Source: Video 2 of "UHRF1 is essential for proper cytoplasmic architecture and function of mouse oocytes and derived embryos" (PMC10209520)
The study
UHRF1 is known for maintaining DNA methylation in the nucleus of somatic cells, but in mouse oocytes and preimplantation embryos most of it is in the cytoplasm. The authors delete Uhrf1 only in oocytes (Zp3-Cre), fertilise these oocytes in vitro with wild-type sperm, and study the oocytes and the resulting "maternal knockout" (mat-KO) embryos.

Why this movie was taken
It compares living control and mat-KO embryos in culture, starting as zygotes. Top panel, labelled Control: Uhrf1 2lox/+. Bottom panel, labelled Uhrf1 mat-KO: Uhrf1 1lox/+. One representative embryo of each is shown (12 of each were filmed). The images are greyscale transmitted light; no fluorescent marker is mentioned for this movie. Embryos were imaged every 5 min for 54 h; no clock is printed, and many file frames appear to be duplicates, so the time step between distinct frames is unsure. Scale bar (bottom right) 20 µm.

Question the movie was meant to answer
Do the contents of the cells look and behave the same in control and mat-KO embryos over time, and if not, how and when do they differ?

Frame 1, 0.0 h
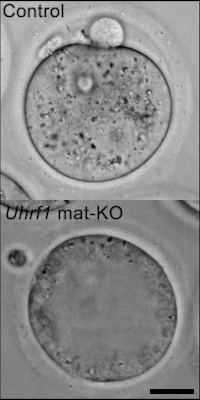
Each panel follows a mouse zygote, a single cell about 65 to 70 µm across inside its zona pellucida, which runs on proteins, RNAs and organelles stocked by the oocyte. Normally the maternal and paternal pronuclei form, replicate DNA and meet before the first mitosis; in mice, major genome activation waits until the two-cell stage. Both embryos received a wild-type paternal Uhrf1 allele, so the early difference is the maternal supply. In other work, cytoplasmic UHRF1 has been linked to the cytoplasmic lattices, fibrous assemblies that store maternal proteins. The experiment asks whether losing it changes how the cytoplasm is organised and how the embryo divides.

Both cells are still undivided, and they already differ. The control has extruded a large polar body, and its granules, probably vesicles, lipid and clustered organelles, are dispersed through the interior. A smooth round body beneath the polar body is probably a nucleolar precursor or a young pronucleus. In the mat-KO zygote, granules are crowded into a cortical rim around a smooth, granule-poor centre, suggesting that organelles are excluded from the interior or not held there. Its pronuclei are not clearly visible, and the small dark body outside may be a polar body remnant. A single focal plane and one embryo per genotype limit this comparison.

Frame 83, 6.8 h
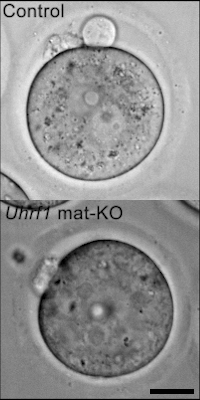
Both zygotes bring their pronuclei together, so loss of maternal UHRF1 has not stopped this mat-KO embryo from building or moving them. In the control, two pronuclei with nucleolar precursor bodies stay about 20 µm apart until 6 h or later, and are about 11 µm apart by 6.8 h. In the mat-KO, two bodies come into view between 0.7 and 1.5 h, about 18 to 20 µm apart until 3 h, then lie almost side by side, about 6 µm apart, by 4.5 h. Its pronuclei therefore meet no later than the control's, and apparently earlier. Cytoskeletal transport and cytoplasmic flow probably drive this approach.

The mat-KO's smooth centre largely disappears by 2.2 h, just as the pronuclei sharpen, so refocusing probably explains part of the change. Its cytoplasm still differs: a few coarse dark clumps and smooth round patches replace the control's many scattered granules. Between 3 and 6.8 h the control's granule pattern is largely preserved over 30 min, whereas the mat-KO's is mostly lost within 10 min, as expected if organelles are poorly anchored. A granular polar body, probably rotated into view, indents the mat-KO cortex from 3 h. Neither cell has divided.

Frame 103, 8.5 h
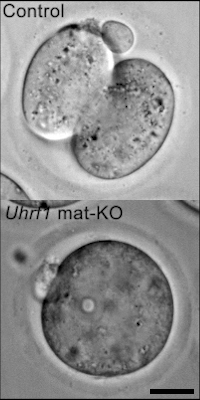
The control zygote enters and largely completes its first mitosis, while the mat-KO zygote stays in its pronuclear stage. In the control, both pronuclei and their precursor bodies vanish between 6.8 and 7.0 h, marking nuclear envelope breakdown. A granule-poor zone then occupies the cell centre, probably because the spindle excludes organelles. The cell is still round at 8.2 h, elongates by 8.3 h, and by 8.5 h a deep furrow, normally driven by an actomyosin ring, separates two similar-sized blastomeres. Mitosis thus takes about 1.5 h from nuclear disappearance to furrow. Both daughters inherit granules, though final separation cannot be judged.

The mat-KO still shows a large precursor body and remains round, although its pronuclei met hours ago, so the lag arises after pronuclear meeting. Perhaps preparation for mitosis is slowed, or it began later. Outside the spindle zone, the control's granule pattern changes little over 10 min even during mitosis (correlation about 0.7 to 0.9), whereas the mat-KO's is mostly lost in that time (about 0.2 to 0.35). That supports weaker cytoplasmic anchoring, although clumps leaving the focal plane could exaggerate it.

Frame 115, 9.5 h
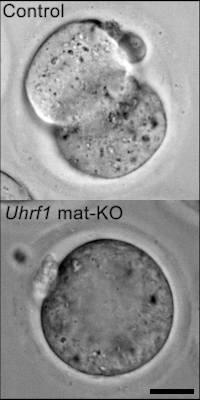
The mat-KO zygote now enters its first mitosis, about 2 h after the control, so its lag was a delay rather than a pronuclear arrest. Its nucleolar precursor body persists at 8.8 h and is gone by 9.0 h, marking probable nuclear envelope breakdown. At the same time its cytoplasm reorganises: granules gather in a rim beneath the cortex, and a broad smooth centre persists through 9.5 h without elongation or a furrow. Spindle assembly probably helps displace organelles, but this clearing extends further than the control's central zone, consistent with weakly anchored organelles. It resembles the pattern at 0 h, suggesting that the distribution changes with cell-cycle stage.

The control blastomeres press together and shift relative to each other, so they overlap in this view and the second seems smaller. Granules remain dispersed, with clusters near the division plane. A smooth rounded area beside the cleft from 9.2 h could be overlapping membrane, a bleb or a reforming nucleus; no clear nuclei are visible yet.

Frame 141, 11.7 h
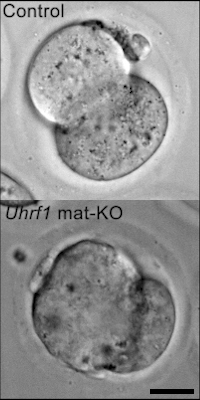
The mat-KO zygote completes most of a prolonged first mitosis and begins to divide. From nuclear disappearance near 9.0 h to the first notch of a furrow at 11.3 to 11.5 h, it takes about 2.5 h against 1.5 h in the control, so its lag grows from about 2 h to 3 h. Slow spindle assembly or a prolonged checkpoint could explain this; the spindle itself is not visible.

The granule-poor zone shrinks to the cell's core by about 10 h as wavy, roughly radial streaks appear in the surrounding cytoplasm. The streaks peak around 10.6 to 11.0 h and fade by 11.3 h. They may be membranes or organelles aligned along microtubules, a pattern not seen in the control's mitosis. Coarse clumps keep relocating. The furrow separates parts that look unequal, though a tilted cleavage plane could exaggerate this, and the larger part's cortex becomes irregular.

The control begins nuclear rebuilding: two faint round bodies, probably nucleolar precursors, appear in its lower blastomere by 11.5 h, about 3 h after cleavage. Its granules spread away from the division plane. The rounded area beside its cleft fades after 10.0 h, making a reforming nucleus unlikely there. Its polar body shrinks and becomes patchy, probably degenerating.

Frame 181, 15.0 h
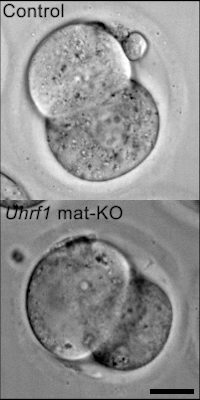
Both embryos settle into two-cell interphase and show rebuilt nuclei, with the mat-KO still about 2 to 3 h behind. In the control, round nucleolar precursor bodies that were faint in the lower blastomere at 11.7 h become clear and more numerous by 12.8 h, inside a granule-poor nuclear area; matching bodies mark a probable nucleus in its sister.

The mat-KO completes its furrow by 12.2 h, its irregular cortex smooths, and the daughters round up. Part of the smaller cell lies beneath its sister, so the earlier size inequality was probably exaggerated. Smooth round bodies, probably nucleolar precursors, are faint in the larger cell by 13.8 h and clearer by 14.2 h, and several dark ones mark a nucleus in the smaller cell, next to the contact, by 14.7 h. Rebuilding thus takes roughly 2.5 to 3 h after cleavage, no longer than in the control, suggesting that the delay arose before and during mitosis.

The cytoplasm still differs: control granules stay scattered around the nuclei, whereas dark clumps in the mat-KO gather near the cortex from about 13.5 h, leaving a smoother interior. Cortical crowding is therefore not confined to mitosis, consistent with poor organelle anchoring.

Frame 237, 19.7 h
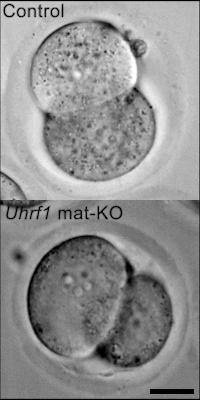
Both embryos stay in two-cell interphase, which is long in mouse and is when the embryo's own genome becomes broadly active; transcription itself is not visible here. The larger mat-KO blastomere now has a well-defined nucleus: nucleolar precursor bodies cluster from 15.8 h, and about five are distinct by 17.3 h. They shift relative to one another, probably as the nucleus moves or rotates. Its sister still shows several dark bodies near the contact at 15.7 h and at 18.8 h, so both nuclei persist without maternal UHRF1.

The cytoplasm diverges further. The larger mat-KO cell confines granules to a thin cortical rim and a patch beside its sister, leaving a smooth region much broader than the nucleus. The segregation is therefore regional as well as cortical, and it lasts for hours in interphase. Large clumps disperse or leave focus, while others persist near the cleft in the smaller cell. Control granules remain spread around the nuclei, consistent with a scaffold that holds organelles in place.

The control polar body swells into a clear vesicle at 15.3 h and collapses by 15.5 h, as expected if it lyses.

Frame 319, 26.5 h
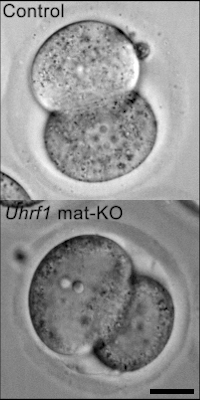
Both embryos remain in two-cell interphase, about 18 h after the control's cleavage and 15 h after the mat-KO's, so neither yet reveals whether the second division is delayed. The main change is that organelle segregation now involves both mat-KO blastomeres: by 25.3 to 26.5 h the smaller cell also has a granular rim around a smooth centre holding its faint nucleolar bodies. In its sister, the rim and the granular band along the cell contact persist, while coarse clumps appear in different places. Organelles therefore still move but stay largely outside the interior, as expected if a cytoplasmic scaffold is weakened. Control granules remain spread around the nuclei.

The larger mat-KO nucleus goes from about five visible nucleolar bodies to two prominent ones, whereas several become clearer in the lower control cell. Fusion is possible, but the mat-KO bodies keep changing position and contrast, so nuclear rotation or movement through focus could also explain the loss.

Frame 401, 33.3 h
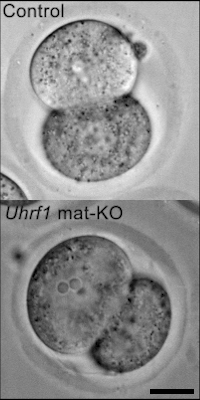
Both embryos are still in two-cell interphase, about 25 h after the control's first cleavage and 22 h after the mat-KO's. Nucleolar bodies persist in both, so no second mitosis is evident and no new division delay can be called.

The mat-KO's organelle segregation partly loosens late in the interval. Sharp cortical rims surround smooth interiors through about 30 h. By 32.2 to 33.3 h the larger cell's rim is broader and hazy patches invade its centre, while granules and clumps lie across much of the smaller cell. Organelles may be re-entering the interior as the cell cycle advances, although a shift in focus toward the cortex could look similar. Control granules stay spread around the nuclei throughout.

In the lower control nucleus, one body looks much larger than its neighbours from 29.5 h and stays so, while the whole set grows fainter by 33.3 h. In the upper nucleus the brightest body also looks larger by then. Growth or fusion of nucleolar bodies is possible. A third body accompanies the mat-KO's two prominent ones by 31.5 h, which favours nuclear movement through focus over fusion as the explanation for at least part of the earlier loss.

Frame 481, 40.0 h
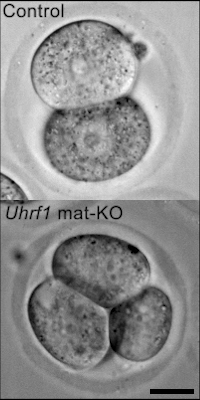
The mat-KO embryo overtakes the control in the cell cycle: both its blastomeres complete a second mitosis about half an hour apart, while both control cells stay in interphase. In the larger blastomere, nucleolar bodies last seen at 36.3 h are gone by 36.5 h, marking probable nuclear envelope breakdown; the cell rounds around a granule-poor centre and cleaves between 38.5 and 38.7 h, after about 2 h. The smaller blastomere loses its smooth nuclear area around 37.6 h as granules spread across it, and cleaves between 39.0 and 39.2 h. One of its daughters stays on the right; the other slides beneath the lower-left cell by 40.0 h. The embryo therefore has four cells although only three are plain. Small round bodies in the upper cell at 40.0 h suggest nuclear rebuilding.

The mat-KO's delay was not carried forward as a fixed lag, but the control, still two-celled about 31 h after cleavage, may be stalled or slow in culture, so this pair cannot show that losing UHRF1 speeds division. The control's nuclei each come to show one large dominant nucleolar body.

Granules now reach the interiors of the mat-KO daughters, but dark patches along contacts, a cortical clump and a smooth corner keep the distribution uneven. Control granules stay dispersed outside the nuclei.

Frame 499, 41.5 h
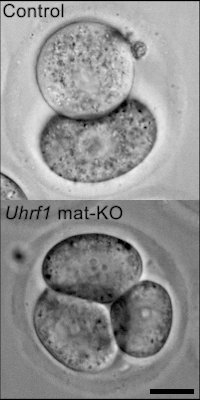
The upper control blastomere probably enters its second mitosis, which weakens the earlier suggestion that this embryo had stalled. Its bright nucleolar body, visible through 41.0 h, blurs by 41.2 h and is lost as a distinct body by 41.5 h, consistent with nuclear envelope breakdown. The cell becomes nearly spherical at the same time and presses into its sister, which flattens into a bean shape around it. Rising actomyosin cortical tension normally drives such mitotic rounding. The sister keeps its sharply bounded nucleus, so the two cells are out of step. Control granules remain dispersed.

The three visible mat-KO cells stay undivided. Several nucleolar bodies are distinct in the upper cell and one is bright in the right-hand cell, supporting interphase nuclei there. The upper cell's interior becomes smoother as granules gather beneath the cortex and along the contact. Organelle segregation thus re-emerges after division, while clumps in the cell to its lower left change places every 15 min or so, consistent with weak anchoring, though focus shifts may contribute.

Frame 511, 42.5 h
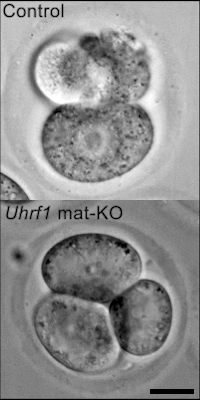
The upper control blastomere completes most of its second mitosis, confirming that it was slow or late rather than permanently stalled. A granule-poor zone occupies its centre from 41.7 to 42.2 h, probably where the spindle excludes organelles. Cleavage is then abrupt: one side bulges behind a crease at 42.3 h, and two lobes are evident by 42.5 h. Nuclear disappearance to cleavage takes a little over 1 h, similar to this embryo's first mitosis. The daughters lie at different depths, so their sizes and final separation cannot be judged; the ragged outer edge may be cortical blebbing. As the rounded cell divides, its still-interphase sister loses its indentation and becomes oval, which suggests pressure from that cell had deformed it.

All three visible mat-KO cells remain undivided. In the upper cell, nucleolar bodies shift in and out of view, while cortical granules merge into an elongated clump by 42.0 h and partly separate by 42.5 h. Its organelles can therefore rearrange yet remain largely peripheral, unlike the control's dispersed granules.

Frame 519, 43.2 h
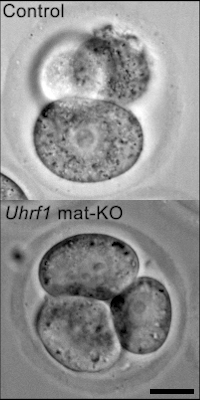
The control's two new daughters relax and settle against each other after cleavage, making it a three-cell embryo with its lower blastomere still in interphase. The lobes stay separate and rounded but overlap in depth. Granules line up along the boundary in the right-hand daughter by 42.8 to 42.9 h, and neither daughter shows a clear nucleus yet. The ragged fringe persists for 40 min, whereas cytokinetic blebs usually retract within minutes, so cell fragments or polar body remnants now seem likelier than blebbing. The lower cell keeps its nucleolar body inside a granule-poor nucleus.

The mat-KO's upper and right-hand cells remain in interphase: nucleolar bodies shift in and out of view, and one is distinct in the right-hand cell at 43.2 h. Their clumps stay along the cortex and contacts. In the lower-left cell, a bright nucleolar body present through 43.0 h is indistinct at 43.2 h while coarse granules rearrange around it. So brief a loss, with no rounding, is more likely movement through focus than mitotic entry; the hidden fourth cell beneath probably also blurs this cell.

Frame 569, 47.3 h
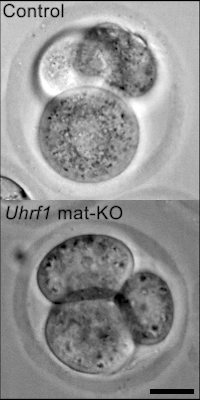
The lower control blastomere probably enters its second mitosis, about 5 to 6 h after its sister. Its nucleolar body stays inside a clear nucleus through 46.7 h, but both are gone by 47.0 h, leaving a granule-poor centre where a spindle probably assembles. The cell changes from oval to nearly spherical at the same time and crowds the two daughters, as expected of mitotic rounding. Its granules remain evenly scattered around that zone.

The mat-KO's cells remain undivided. In the lower-left cell a bright nucleolar body is visible through much of the interval and as late as 47.2 h, so this cell has stayed in interphase. At 47.3 h the body is indistinct and wavy granular texture crosses the cytoplasm, but the group is also turning and another cell lies beneath, so a change of plane explains this at least as well as mitotic entry. The other cells show shifting nucleolar bodies. Upper-cell granules form coarser clusters, some deeper than the cortex, so peripheral segregation loosens only partly.

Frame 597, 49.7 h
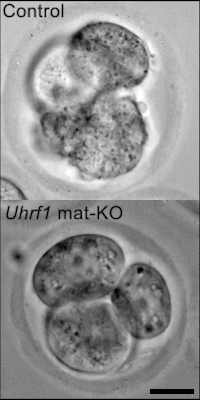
The lower control blastomere appears to begin cleaving after a prolonged second mitosis. It stays spherical through 49.2 h, while granules drift back across its granule-poor centre from about 48.1 h, perhaps as the spindle moves or turns out of focus. Between 49.5 and 49.7 h it abruptly becomes lobed, with a ragged cortex and a small round bleb. Unstable cortical actomyosin commonly produces blebs during cytokinesis, but fragmentation is possible and no completed furrow is visible. Nuclear disappearance to this shape change takes about 2.7 h, against just over 1 h in its sister, so slow mitosis is not unique to the mat-KO. In the right-hand upper daughter, a smooth round area through 49.2 h is probably a rebuilt nucleus.

The lower-left mat-KO cell stays in interphase: its bright nucleolar body is in view again from 48.3 to 49.0 h. As the group turns, granules form a dark arc across this cell by 49.5 h, and its clumps keep relocating. The upper and right-hand cells keep shifting nucleolar bodies and largely peripheral clumps.

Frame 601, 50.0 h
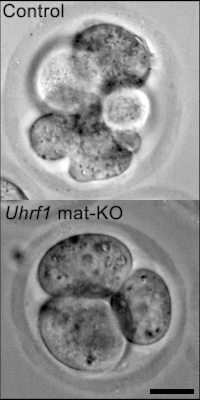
The lower control blastomere breaks into several unequal lobes instead of forming two clear daughters, so its cleavage now looks abnormal and fragmentation has become the better reading. Within about 10 min its blebbing cortex splits into pieces. By 50.0 h these are a rounded lobe on the left, a central and lower mass, a sphere about 20 µm across near the upper daughter, and a bud about 10 µm across. Furrows forming at several sites, perhaps from a disorganised spindle after the long mitosis, or unstable cortical actomyosin could do this. Some lobes may still be connected or be reabsorbed, and which contain chromosomes is unknown. The larger pieces carry fine, dispersed granules, so even this disrupted cell does not form the mat-KO's coarse clumps. This control is therefore a poor standard for division timing.

The mat-KO's lower-left cell still has no furrow or clear nucleus, and its granules gather into a compact clump near the outer cortex. Nucleolar bodies persist in the other two cells.

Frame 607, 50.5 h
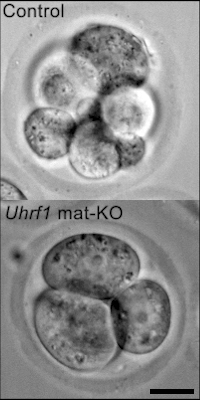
The control's fragmenting lower blastomere rounds up into separate-looking bodies. Over half an hour the left lobe and the lower mass become smooth with a sharp cleft between them, as cortical tension would do to newly partitioned cytoplasm; whether bridges still join them cannot be seen. The sphere beside the upper daughter enlarges to roughly 24 µm, either by receiving cytoplasm from a neighbour or by moving through focus, and the bud becomes a granular piece. Another round granular body, about 20 µm across and probably a further lobe at a different depth, overlaps the left upper daughter from 50.2 h. A small, nearly clear vesicle appears near the centre, perhaps a bleb pinched off without organelles. None shows a convincing nucleus, so which pieces are nucleated remains unknown. The larger pieces keep dispersed granules.

The mat-KO shows three cells, with the fourth hidden. Nucleolar bodies are clear in the upper and right-hand cells, and a smooth round body comes into view in the lower-left cell at 50.3 h, supporting interphase in all three. The lower-left cell's compact cortical clump loosens by 50.5 h, so this clustering was transient, as expected if its organelles are weakly anchored.

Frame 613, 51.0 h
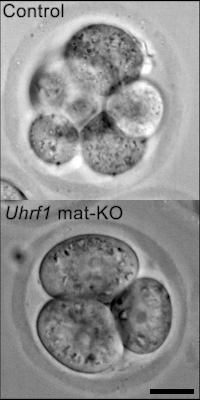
The control's fragmenting lower blastomere partly reverses: the granular piece fuses back into the lower mass. The cleft between them fades by 50.7 h, and one smooth outline about 30 µm across encloses both by 50.8 h. They were probably still joined by a cytoplasmic bridge, letting the furrow regress and cortical tension round up the combined body. The nearly clear central vesicle becomes a larger, granular, angular body wedged between its neighbours. Cytoplasm may have flowed into it, or a deeper lobe may have come into focus. The left lobe, the sphere and the granular body over the left upper daughter stay separate, so partitioning remains abnormal, with no convincing nucleus and granules still dispersed.

The mat-KO's cells remain undivided. In the lower-left cell the haze clears, granules form a peripheral arc, and a smooth round body is clear at 50.8 to 51.0 h, so this cell is in interphase. The upper cell likewise keeps its granules beneath the outer cortex while its nucleolar body fades, probably through focus.

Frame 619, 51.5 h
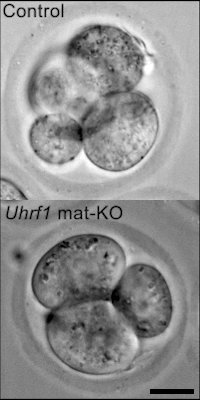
The control's fragmenting blastomere undoes more of its abnormal cleavage: the sphere that stayed separate at 51.0 h now merges into the lower mass. The boundary between them is lost by 51.2 h, leaving only a notch on the outer side, and cortical tension then probably rounds the joined body into a smooth cell about 35 µm across by 51.5 h. Such quick merging suggests a remaining cytoplasmic bridge and a regressing furrow rather than fusion of fully separate cells. The left lobe stays apart at about 24 µm, so the outcome is still unequal. No clear nucleus shows in the merged cell, which could contain more than one chromosome set, and its granules remain fine and dispersed.

The visible mat-KO cells stay undivided while the group turns together inside the zona, so some of the apparent clump movement is simple rotation. Even so, coarse clumps collect beneath the upper cell's outer cortex. The lower-left cell's nucleolar body is in view through 51.3 h and becomes indistinct by 51.5 h as the group turns, so it is probably still in interphase.

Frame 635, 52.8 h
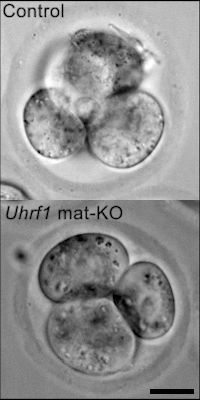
The control's fragmenting blastomere probably undoes another abnormal cleavage. Through 52.5 h the left lobe stays separate from the blurred granular body above it; by 52.7 h their boundary is gone and the lobe extends upward, then rounds into a cell about 30 µm across by 52.8 h. This sudden enlargement fits a regressing furrow and cortical tension, although rotation bringing a wider part into focus could contribute. The small central body becomes a smooth sphere and remains apart. Granules stay dispersed.

The visible mat-KO cells remain undivided. The upper cell's nucleolar body sits in a smooth nuclear area at 51.8 to 52.4 h, and a large ring-like one appears in the right-hand cell by 52.7 h, supporting interphase in both. The lower-left cell shows a granule-ringed body at 52.0 to 52.2 h and a bright one again at 52.7 h, so it too is still in interphase. The upper cell's cortical clump breaks into smaller clusters that stay peripheral, so its organelles rearrange without dispersing evenly.

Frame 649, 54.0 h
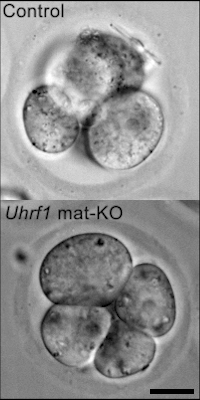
The mat-KO embryo begins its third round of division. In the lower-left cell a smooth, granule-ringed area, probably its nucleus, is visible at 53.0 h and gone by 53.2 h. The cell elongates by 53.8 h, and by 54.0 h a cleft separates two daughters about 30 µm across, after a mitosis of about 1 h. Four cells are now visible; counting the one that slid beneath this pair at the previous division, the embryo probably has five. This cell was born when the larger two-cell blastomere cleaved at about 38.6 h, so its cycle lasted about 15 h. Its sister, the upper cell, loses its nucleolar body and nuclear area between 53.0 and 53.3 h and rounds slightly, probably entering mitosis almost in step with it, while the right-hand cell, from the other two-cell blastomere, keeps a nucleolar body. Timing thus follows lineage rather than being random. Both new daughters inherit coarse, patchy clumps, so division does not even out the cytoplasm.

In the control's merged cell, a round body within a faint ring appears by 53.7 h, probably a rebuilding nucleus. Its fine granules remain dispersed, so the contrast in organelle distribution outlasts unreliable division timing in both embryos.

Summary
A zygote begins development on proteins and organelles stocked by the oocyte, which must be spread through the cytoplasm and shared at division. In the control, granules stay scattered around pronuclei, spindles and nuclei, and largely keep their places. The mat-KO zygote starts with a cortical rim of granules (0 h), brings its pronuclei together by 4.5 h in a coarser, shifting cytoplasm, then clears its centre again as its nuclei disappear (9.0 h). The control cleaves near 8.5 h; the mat-KO cleaves at 11.3 to 11.7 h, after a mitosis of about 2.5 h against 1.5 h. Both rebuild nuclei in a long two-cell interphase, when mat-KO granules segregate to the cortex and cell contact until about 30 h, then partly loosen. The mat-KO blastomeres divide near 38.6 and 39.1 h, giving four cells, one hidden beneath another; one cell divides again at 54.0 h, probably making five. One control blastomere divides near 42.5 h; the other fragments from 49.7 h and partly re-merges. Maternal UHRF1 loss is therefore associated here with disturbed cytoplasmic organisation, without preventing nuclear rebuilding or cleavage.

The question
No: the contents differ from the first frame. Control granules stay dispersed (0, 15.0, 41.5 h), even in fragmenting cytoplasm (50.0 h). Mat-KO granules form cortical rims and coarse clumps that change places (0, 9.0 to 11.7, 15.0 to 30, 50.0 h). In the zygotes the control's granule pattern is mostly preserved over 10 to 30 min (correlation about 0.6 to 0.9), whereas the mat-KO's is largely lost within 10 min (about 0.25). At two cells the gap narrows (0.9 against 0.7), and the uneven distribution persists at 54.0 h. This is consistent with loss of the cytoplasmic lattices, of which UHRF1 is a structural part and which disappear without it (PMC13728194), but lattices and individual organelles are not visible. The movie answers clearly for this pair's appearance and only partly for behaviour and cause: there is one embryo per genotype, one focal plane and some rotation. Division timing should not be compared here, because this control is atypical: in the study's companion movie about 10 of 12 controls had passed two cells by 36 h, and fragmentation was seen mainly in mat-KO embryos.

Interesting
1. Mat-KO segregation comes and goes: present at 0 h, largely lost by 2.2 h, back at 9.0 h and through much of two-cell interphase. Cell-cycle-regulated cytoskeletal forces may move poorly anchored organelles. Moderately sure, since focus contributes. Test by 3D imaging of labelled mitochondria, ER and lipid, with actin or microtubule inhibitors and rescue by nucleus-excluded UHRF1.

2. The mat-KO pronuclei meet no later than the control's, yet mitosis starts 2 h later and lasts about 1 h longer, with wavy, roughly radial cytoplasmic streaks strongest at 10.6 to 11.0 h. Membranes may align on microtubules while spindle assembly or checkpoint release is slow. Sure of the delay in this embryo, unsure of the cause; in the companion movie mat-KO first mitoses look only modestly longer on average, with a few near 3 h. Test with live tubulin, ER and chromosome markers, and checkpoint inhibition.

3. The fragmenting control blastomere re-merges pieces by 51.5 h, and a probable nucleus appears in the merged cell by 53.7 h. Residual bridges may let furrows regress, possibly leaving abnormal ploidy. Fairly sure of merging, unsure of ploidy. Test with membrane and H2B reporters, then chromosome counts.

